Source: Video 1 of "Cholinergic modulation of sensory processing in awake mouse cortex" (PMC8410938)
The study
The authors use fast wide-field imaging through thinned skull in awake, head-fixed mice. The mice express the voltage indicator Butterfly 1.2 only in layer 2/3 cortical pyramidal neurons. The study asks how acetylcholine influences cortical responses to touch.

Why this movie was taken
It is part of the basic description of responses in mice without cholinergic manipulation, comparing a brief (2 ms) forepaw vibration with a 20 ms air puff to the whiskers. Two maps of the hemisphere contralateral to the stimulus are stacked, one per stimulus. They are unlabelled; the supplement's wording "Paw Whisker" suggests paw on top and whisker below, but this is unsure. Each map averages quiet trials from several mice. Colour is the change in acceptor/donor fluorescence ratio: red, depolarised (to +0.5%); blue, hyperpolarised (to −0.5%). The green square is probably bregma (white in the paper's figures). Imaging was at 100 Hz; the printed clock runs from −100 to 600 ms, with stimulation at 0 ms. Scale bar probably 1 mm, as in the matching figure.

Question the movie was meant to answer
Does membrane voltage change across the cortex after each stimulus, where and when, and do the two stimuli differ?

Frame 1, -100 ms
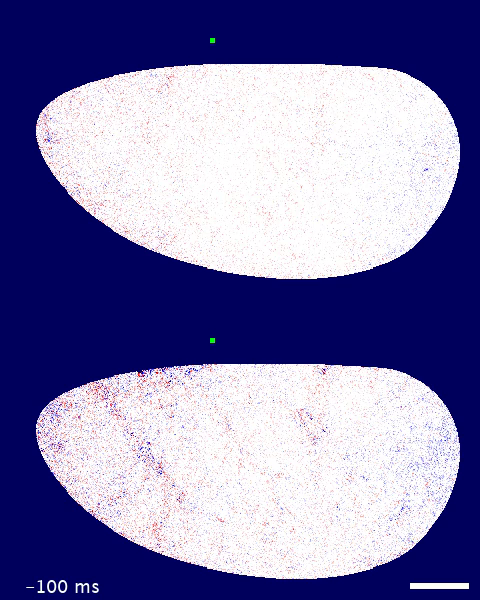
The system is the layer 2/3 pyramidal network of one cortical hemisphere in awake, quiet mice, with frontal and motor cortex toward the narrow end, visual cortex toward the broad end and the midline on the side of the presumed bregma mark. Touch signals from the opposite forepaw or whiskers normally climb through brainstem and thalamus to separate territories of primary somatosensory cortex. There, thalamic and layer 4 input depolarises layer 2/3 cells within tens of milliseconds, local interneurons curb them, and long-range axons can recruit secondary somatosensory and motor cortex. Butterfly 1.2 reports the pooled membrane voltage of these cells, much of it probably subthreshold. The two stimuli will test where this excitation starts, how far it spreads and what follows it.

A tenth of a second before stimulation, neither map shows a coherent depolarised or hyperpolarised area: most of the cortex sits near zero, with mixed-sign speckle. This does not mean the neurons are silent; spontaneous fluctuations unlinked to the stimulus largely cancel in the average. The faint hyperpolarised bias over posterior cortex is too weak to interpret. The presumed whisker map is noisier, and its oblique frontal streak probably follows a blood vessel rather than a band of active neurons.

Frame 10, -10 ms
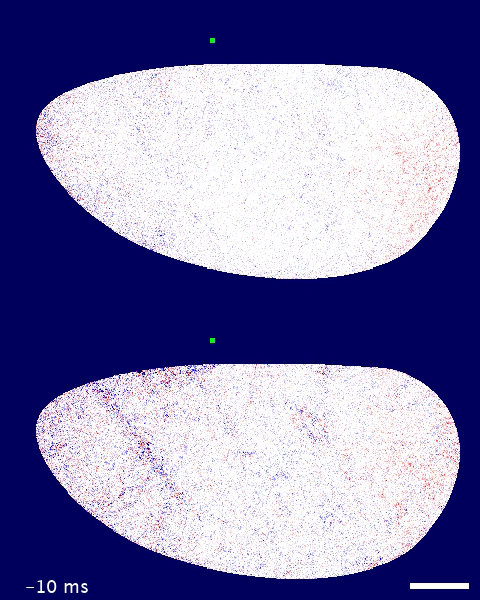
Touch has not yet arrived, and layer 2/3 of somatosensory and motor cortex shows no organised response in either map. Two slow trends run in opposite directions. Posteriorly, probably over visual cortex, the faint hyperpolarised bias fades by about -60 ms and becomes a faint, diffuse depolarised one that builds to the end of the interval. Central and frontal cortex instead slips slightly negative by -10 ms. The earlier bias therefore looks like the start of a slow drift rather than isolated noise.

Because the drift occurs before stimulation and in both maps, neither touch can have caused it. It could be a slow voltage change, perhaps driven by light or another cue locked to trial onset, or a residual blood-related or optical drift; these maps cannot separate them. If zero is set from this pre-stimulus window, any slow trend would cross it in this way. Later posterior depolarisation, and later slow negativity in front of it, must be judged against this drift. The frontal streak stays fixed while its signs flicker, which supports a vessel.

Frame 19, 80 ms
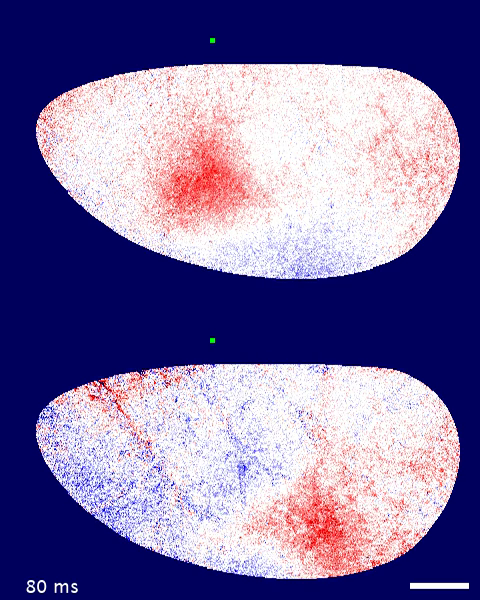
Touch has reached cortex, and each stimulus depolarises layer 2/3 in its own territory. By 20 ms a faint patch appears in each map. One lies about 2.4 mm lateral to the bregma mark (if the bar is 1 mm), where forepaw cortex should be, and the other is farther back and more lateral, matching barrel cortex; this supports paw above, whisker below. Both strengthen steeply by 40 ms, are strongest around 50-60 ms and weaken by 80 ms. That is probably thalamic and layer 4 drive amplified by local excitation, then curbed by inhibition.

Frontal cortex responds in opposite directions. After paw touch, depolarisation spreads medially and forward, reaching motor cortex near the paw core at about a quarter of the core's strength and the frontal pole more weakly. After the puff, lateral frontal cortex hyperpolarises from 40-50 ms and anterolateral cortex by 70 ms, while central cortex barely changes. Awake mice given whisker puffs show hyperpolarisation in secondary motor, then primary motor and mouth and nose cortex (PMC6086870), so this is probably partly neural, though the strong shift of the vessel-like streak suggests some movement too.

After paw touch, posterolateral cortex, including much of the whisker territory, hyperpolarises from 40 ms and deepens by 80 ms; recruited interneurons or lost excitatory drive could explain this. Posterior depolarisation continues its drift.

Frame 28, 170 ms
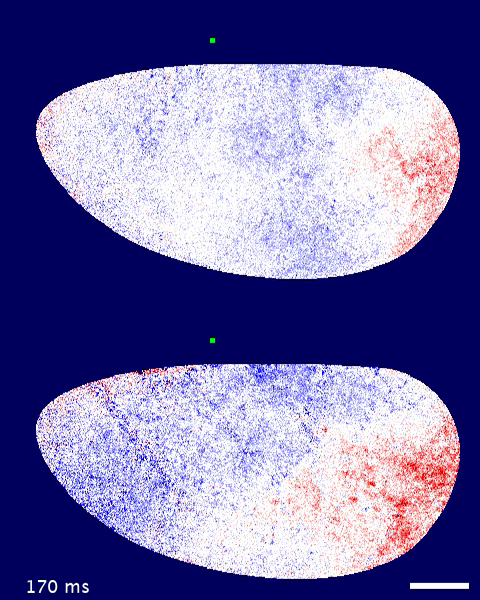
Excitation is collapsing in both touch territories, and layer 2/3 outside them is moving into a broader hyperpolarised phase. Forepaw cortex loses most of its depolarisation by 120 ms and sits near baseline by 140 ms, without a clear undershoot at its core. Barrel cortex declines more gradually, keeping a faint remnant at 170 ms. Local inhibition and fading thalamic drive probably end both responses.

After paw touch, posterolateral hyperpolarisation is strongest around 110-120 ms. A second area appears behind forepaw cortex and reaches the midline by 160 ms, while frontal cortex turns weakly negative. After the puff, negativity deepens across frontal, central and posteromedial cortex until about 140-160 ms, then eases frontally. Slow GABA-B inhibition or lost cortical and thalamic excitation could explain this; persistent vessel-like streaks still allow a movement contribution.

Posterior depolarisation strengthens, especially after the puff. Drift may continue, but a sound or eye response to the puff could add to it.

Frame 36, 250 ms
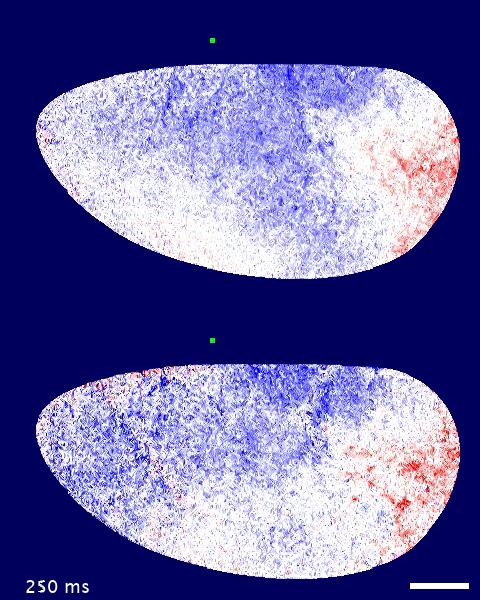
Layer 2/3 is now in a widespread late hyperpolarised phase, and the cortical patterns after the two touches are becoming more alike. After paw touch, the separate negative areas deepen and join by about 220-250 ms into a continuous zone from posteromedial cortex, probably including retrosplenial cortex, through central to posterolateral cortex. It also extends into medial frontal cortex, and forepaw cortex itself slips below baseline, at about half the depth of central cortex, while anterolateral cortex stays near zero.

After the puff, barrel cortex loses its depolarised remnant by about 220 ms and turns faintly negative in places by 250 ms. Posteromedial hyperpolarisation deepens; frontal negativity eases around 200-210 ms, then returns, so its earlier easing was not a lasting recovery.

This convergence suggests a shared component rather than local inhibition alone, perhaps reduced thalamocortical drive or a state change: in mice with this indicator, arousal hyperpolarises barrel cortex but first depolarises primary visual cortex (PMC5883328). Slow optical drift remains possible. Posterior depolarisation falls by nearly half after about 200 ms following the puff, whose extra posterior signal therefore looks transient and not simply drift; after paw touch it holds steady.

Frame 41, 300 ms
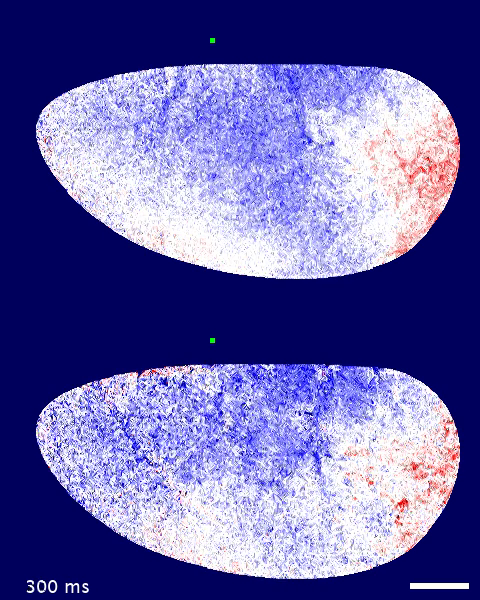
Layer 2/3 stays in the late hyperpolarised phase, which has nearly levelled off after paw touch but is still deepening after the puff. After paw touch, the negative zone keeps its outline and becomes only slightly stronger and more even through central cortex. After the puff, central cortex grows steadily more negative, by about half again since 250 ms, filling the gap between the frontal and posteromedial areas; the most anterior cortex only flickers.

One difference remains: barrel cortex is only weakly negative after the puff, whereas the same region and posterolateral cortex are clearly negative after paw touch. Forepaw cortex, likewise, is less negative after paw touch than central cortex behind it. In neither map, therefore, is the territory just excited the most hyperpolarised, which argues against local inhibition there as the main cause. Reduced long-range or thalamic drive, perhaps with slow GABA-B inhibition, fits better. Persistent vessel-like streaks after the puff mean that movement or blood-related signals could still contribute.

Posterior depolarisation persists after paw touch and thins slightly further after the puff.

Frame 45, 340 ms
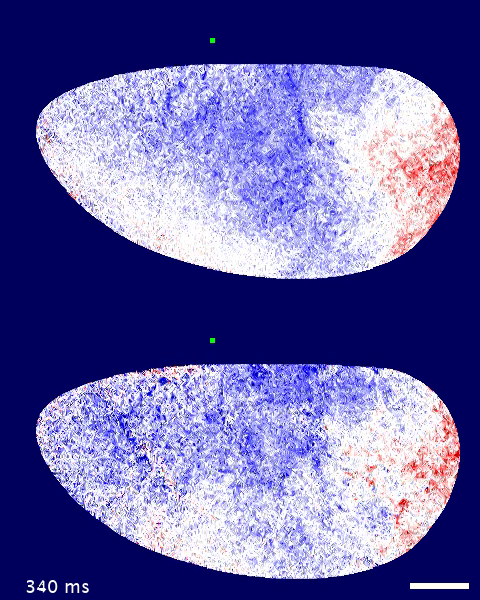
Layer 2/3 no longer changes as one in its late hyperpolarised phase. Posteromedial cortex eases by about a fifth after both touches, whereas central cortex holds its level, or deepens slightly after paw touch. Medial frontal cortex eases only marginally, and frontal changes after the puff stay within the frame-to-frame flicker. A shift shared by both maps but confined to posteromedial cortex is unlikely to belong to either touch circuit; a brain-state change or regional optical drift could produce it.

Barrel cortex remains weakly negative after the puff but is still sinking slowly while posteromedial cortex recovers, so a delayed undershoot cannot be excluded. Negativity this long after such brief stimuli needs a slow process: prolonged loss of thalamic or long-range excitation, perhaps with GABA-B inhibition, fits better than fast GABA-A inhibition alone. Slow optical drift is still not excluded.

Posterior depolarisation strengthens modestly after paw touch and no longer thins after the puff. This slow signal, already present before stimulation, therefore seems largely separate from the touch responses, whether it is neuronal or optical.

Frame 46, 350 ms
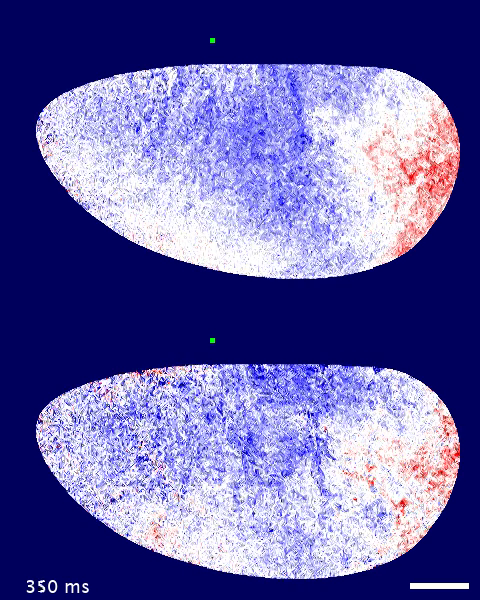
Layer 2/3 holds its late hyperpolarised state after both touches, with no new response or clear recovery in these 10 ms. After paw touch, the negative zone keeps its outline from posteromedial through central to posterolateral cortex. Its slight paling in places is no larger than earlier flicker, so the inhibition or loss of excitatory drive behind it is probably changing only slowly.

After the puff, central and posteromedial cortex remains negative and barrel cortex only weakly so. The most anterior cortex looks slightly less negative, but within its usual flicker. Thin, branching negative lines at the posterior edge of the central zone, already present at 300 ms, hold nearly the same contrast, although compression draws them more sharply here. Their fixed, vessel-like shape favours small movement or blood-related effects over a newly inhibited group of neurons.

Posterior depolarisation persists in both maps, perhaps slightly stronger after paw touch, consistent with the slow signal that began before stimulation.

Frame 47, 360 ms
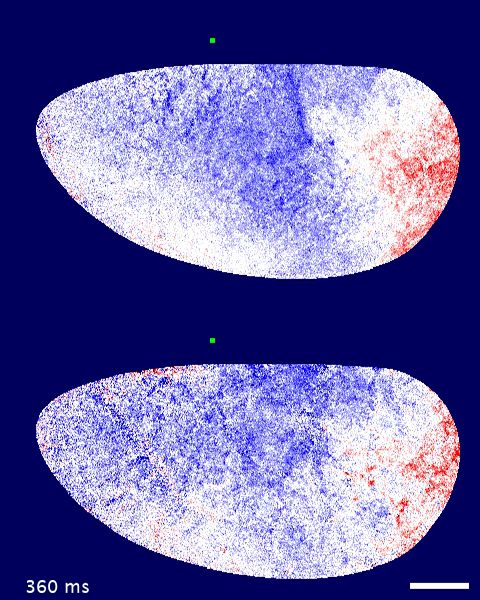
Layer 2/3 stays in its late hyperpolarised state after both touches, with no new response or recovery in this 10 ms. After paw touch, the negative zone still runs from medial frontal and posteromedial cortex through central to posterolateral cortex. After the puff, frontal, central and posteromedial cortex remains negative, while barrel cortex stays only weakly so. Such stability fits a slowly changing cause, probably a lasting loss of thalamic or long-range excitation, although slow optical drift would look equally steady.

The branching negative lines after the puff look softer and the oblique frontal streak clearer, as fine texture changes across both maps at once. That points to compression altering their sharpness, while their unchanged positions still suggest vessels.

Posterior depolarisation persists in both maps without a change beyond flicker.

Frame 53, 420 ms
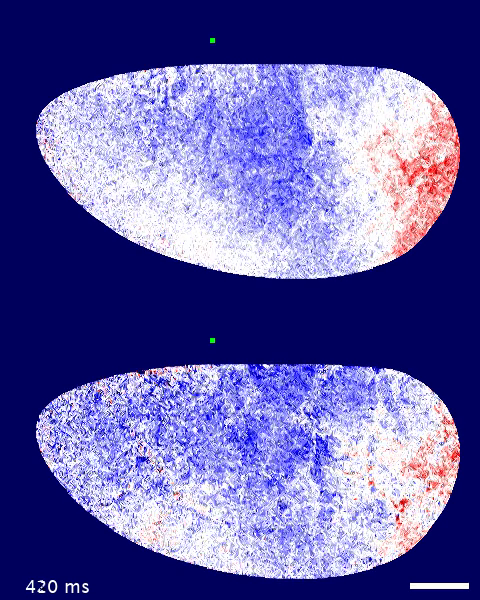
Layer 2/3 stays hyperpolarised after both touches, and central cortex deepens in both, more after the puff. After paw touch, central cortex becomes about a tenth more negative, while posteromedial and medial frontal cortex turns a little paler, most clearly from about 390 ms, so the late phase is shrinking medially as its core strengthens. After the puff, deepening is broader: central and frontal cortex becomes about a quarter to a third more negative, mainly from 390 ms, and barrel cortex sinks over the same period.

Barrel cortex sinks along with its neighbours and remains about half as negative as central cortex, which fits a widespread loss of excitatory drive better than a delayed local undershoot. Slow drift or blood-related signal could look similar.

Posterior depolarisation strengthens modestly after paw touch but not after the puff, where it looks slightly thinner. A single drift common to both maps cannot explain it fully. Compression smears fine texture at 420 ms, so only these broad trends are reliable.

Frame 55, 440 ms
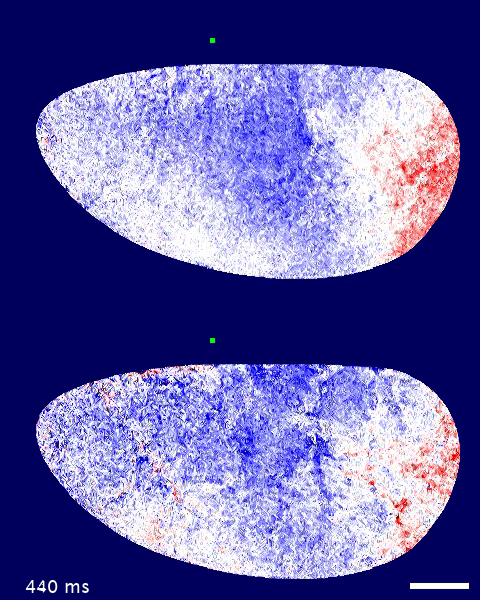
Layer 2/3 stays in its late hyperpolarised phase after both touches, without a new response or clear recovery in these 20 ms. After paw touch, the negative zone keeps its extent from posteromedial through central to posterolateral cortex, and the slight easing of medial frontal cortex goes no further. After the puff, frontal cortex looks most negative at 430 ms and paler again by 440 ms, within its usual flicker. Barrel cortex remains weakly negative. Whatever withdraws excitation or sustains inhibition is therefore changing slowly.

After the puff, the oblique frontal streak turns weakly positive against its negative surroundings, and the branching lines at the posterior edge of the central zone keep their place as their contrast slowly builds. A fixed pattern that grows gradually fits vessels affected by movement or blood-related signals, though compression alters its sharpness from frame to frame.

Posterior depolarisation persists in both maps and remains stronger after paw touch.

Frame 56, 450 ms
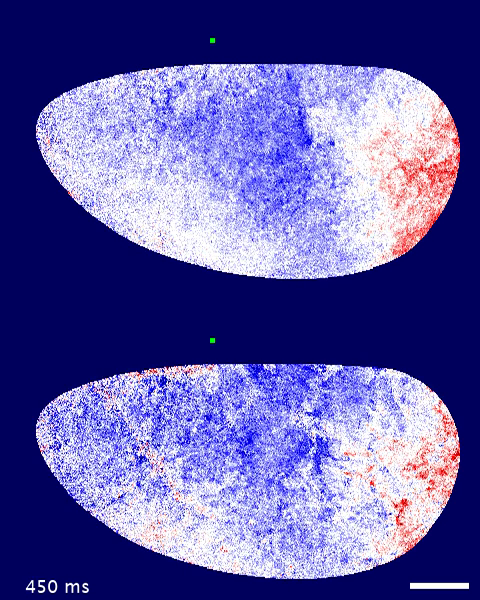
Layer 2/3 remains in its late hyperpolarised phase after both touches, with no new response or recovery in these 10 ms. After paw touch, the negative zone keeps its extent from posteromedial through central to posterolateral cortex. After the puff, central and frontal cortex stays negative and barrel cortex weakly so. Nearly half a second after such brief stimuli, this still fits a slow loss of excitatory drive or slow inhibition, with optical drift not excluded.

Fine texture is crisper at 450 ms, probably from video compression, yet the weakly positive frontal streak and part of the negative branching at the posterior edge of the central zone survive after the puff. This supports vessels rather than compression alone as their source.

Posterior depolarisation persists in both maps, and its strongest signal partly follows thin, branching lines. A blood-related or movement contribution there therefore looks more likely, although visual-cortex neurons may still depolarise beneath it.

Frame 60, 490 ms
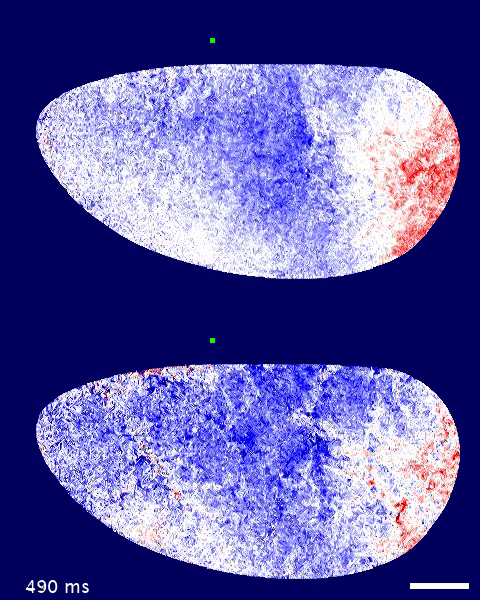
Layer 2/3 moves slowly further into hyperpolarisation after the puff, while its state after paw touch barely changes. After the puff, central and posteromedial cortex becomes modestly more negative from about 470 ms, and barrel cortex sinks at the same time by nearly as much, though it remains the less negative. This continues a slow deepening interrupted by pauses. Over the same period, posterior depolarisation thins after the puff, leaving mainly vessel-like lines, but persists after paw touch.

A negative shift shared by somatosensory and posterior cortex fits a widespread process, such as falling thalamic or long-range excitation or a change in brain state, better than inhibition confined to barrel cortex. A slow blood-related or optical offset could produce the same pattern, and the persistent frontal streak and branching lines keep that possibility open.

After paw touch, the central zone keeps its extent, with no clear recovery. Compression coarsens the texture at 490 ms, so small frontal differences there are not reliable.

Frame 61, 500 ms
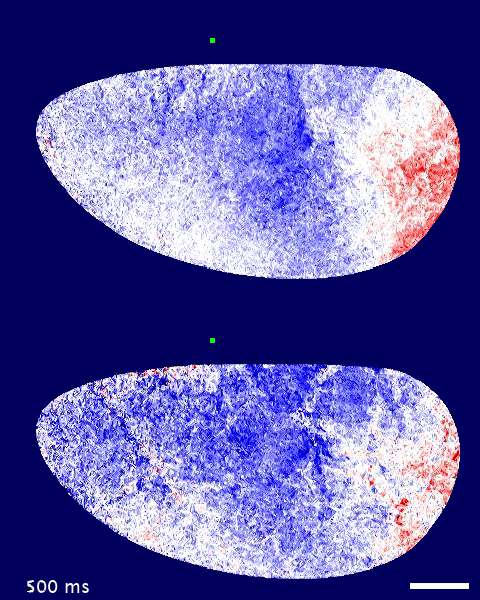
Layer 2/3 stays in its late hyperpolarised phase after both touches, with no new response or clear recovery in these 10 ms. After paw touch, the negative zone keeps its extent from posteromedial through central to posterolateral cortex. After the puff, central, posteromedial and frontal cortex remains strongly negative; barrel cortex looks no more negative than at 490 ms, a pause no larger than flicker, and keeps most of the deepening it has shown since 460 ms.

Anterolateral cortex stays only weakly negative in both maps while its neighbours are clearly so. A uniform optical offset would not spare it, so the cause must differ between regions: probably uneven loss of thalamic or long-range excitation, although blood-related signals can also vary by region. The oblique frontal streak persists after the puff, consistent with a vessel. Posterior depolarisation shows no change beyond flicker and remains stronger and more continuous after paw touch.

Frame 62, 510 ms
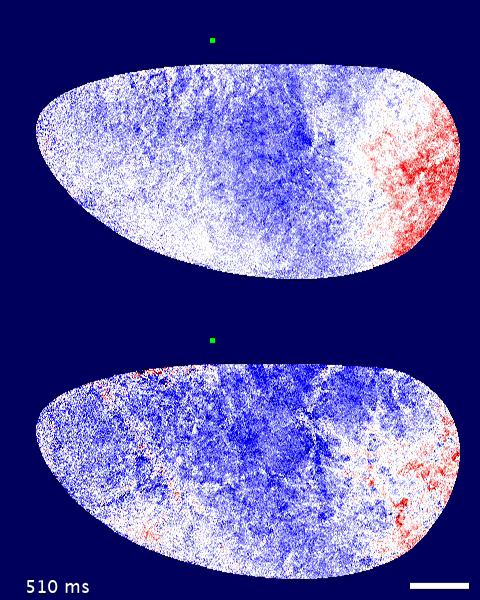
Layer 2/3 stays in its late hyperpolarised phase after both touches, with no new response in these 10 ms. After paw touch, the negative zone keeps its extent from posteromedial through central to posterolateral cortex. After the puff, central and posteromedial cortex remains the most negative, and barrel cortex is still less so. Frontal cortex looks slightly paler in both maps, but fine texture sharpens everywhere at the same moment, probably through video compression, so this is not yet evidence that excitatory drive is returning.

Anterolateral cortex remains only weakly negative in both maps, and after the puff a small, weakly positive patch there persists in place. It is too faint to call a depolarising response and could equally be a vessel or residual noise. The oblique frontal streak also stays fixed, consistent with a vessel. Posterior depolarisation remains stronger and more continuous after paw touch, without a change beyond flicker.

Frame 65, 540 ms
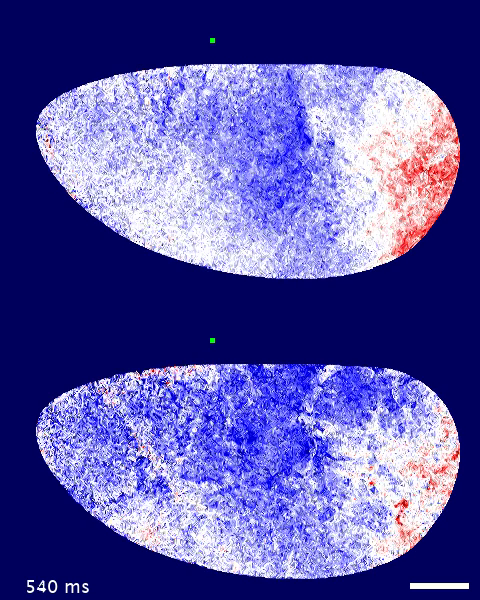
Layer 2/3 deepens its late hyperpolarisation a little further after the puff, while the pattern after paw touch changes little; neither shows a new response or recovery in these 30 ms. After paw touch, the negative zone still runs from posteromedial through central to posterolateral cortex. After the puff, central and posteromedial cortex becomes about a tenth more negative, and forepaw cortex follows the same course, with barrel cortex still less negative. The posterior signal falls at the same time, so this is again a broad shift rather than a barrel response. Frontal cortex does not keep paling, so the change at 510 ms was not returning excitatory drive.

After paw touch, the medial part of the central zone ends abruptly at a thin line, close to where the branching lines lie after the puff. Voltage spreading through connected neurons should usually fade more gradually, so a fixed vessel probably sharpens this border, although the broad negative zone extends far beyond it.

Posterior depolarisation stays stronger and more continuous after paw touch, without a change beyond flicker there.

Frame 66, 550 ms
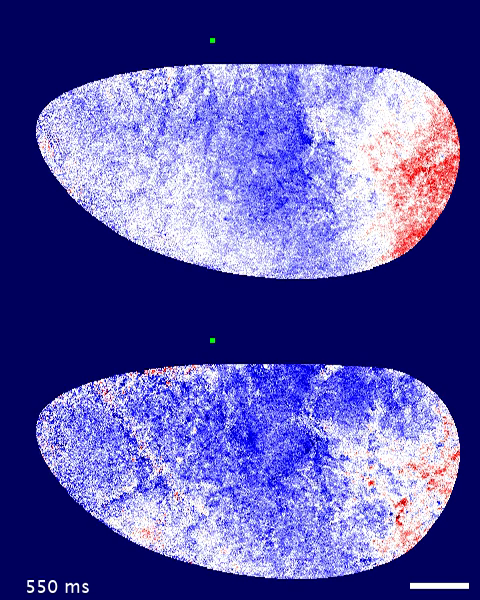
Layer 2/3 stays in its late hyperpolarised phase after both touches, with no new response or clear recovery in these 10 ms. After paw touch, the negative zone still runs from posteromedial through central to posterolateral cortex; after the puff, central and posteromedial cortex is most negative and barrel cortex less so. Frontal cortex looks slightly paler after the puff, but fine texture sharpens at the same moment, so this is no better evidence of returning excitation than the similar paling at 510 ms.

The sharper frame keeps the abrupt medial border after paw touch, and after the puff the frontal streak and the weakly positive anterolateral patch. These are therefore not products of compression; the linear ones fit vessels, while the patch remains unexplained. The broad hyperpolarisation crosses such lines, so a slow loss of excitatory drive remains plausible beneath them, with blood-related signal not excluded. Posterior depolarisation remains stronger after paw touch.

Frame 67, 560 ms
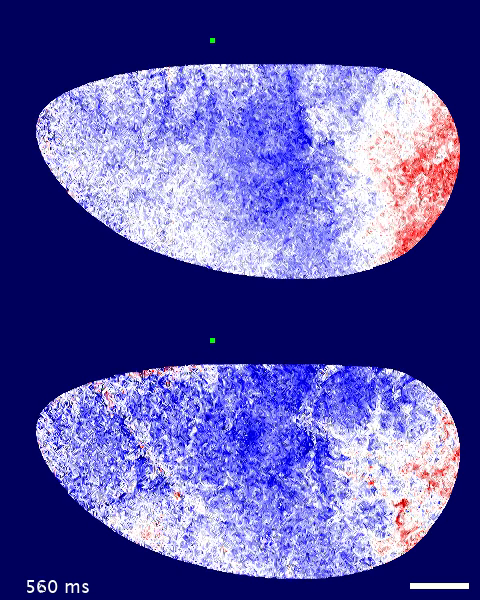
Layer 2/3 stays in its late hyperpolarised phase after both touches, with no new response or clear recovery in these 10 ms. After paw touch, the negative zone keeps its extent from posteromedial through central to posterolateral cortex. After the puff, central and posteromedial cortex remains the most negative and barrel cortex less so. Whatever holds these cells below their pre-stimulus level, probably lost excitatory drive or slow inhibition, has therefore not visibly lifted more than half a second after touch, although slow optical or blood-related drift could look the same.

Frontal cortex looks slightly paler in both maps, but compression smears the fine texture at 560 ms, so this does not show returning excitation. The frontal streak and the faintly positive anterolateral patch stay in place after the puff, unlike the changing speckle around them. Posterior depolarisation also holds, broad after paw touch but patchy and partly vessel-like after the puff.

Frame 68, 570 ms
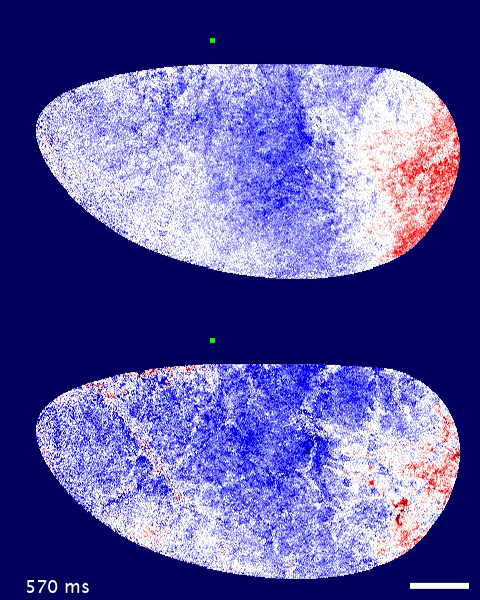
Layer 2/3 stays in its late hyperpolarised phase after both touches, with no new response or clear recovery in these 10 ms. After paw touch, the negative zone keeps its extent from posteromedial through central to posterolateral cortex. After the puff, central and posteromedial cortex remains most negative and barrel cortex less so. This is still compatible with a slow loss of excitatory drive, with optical or blood-related drift not excluded.

Compression blurs the map less at 570 ms, and after the puff the weakly positive frontal streak has a thin negative border along part of one side. At the posterior edge of the central zone, a pale branching line likewise lies against a strongly negative one. Such opposite-signed pairs are what a slightly displaced vessel would produce, so small brain movement probably contributes along these lines, though it cannot easily explain the broad hyperpolarisation between them. Posterior depolarisation remains broader after paw touch.

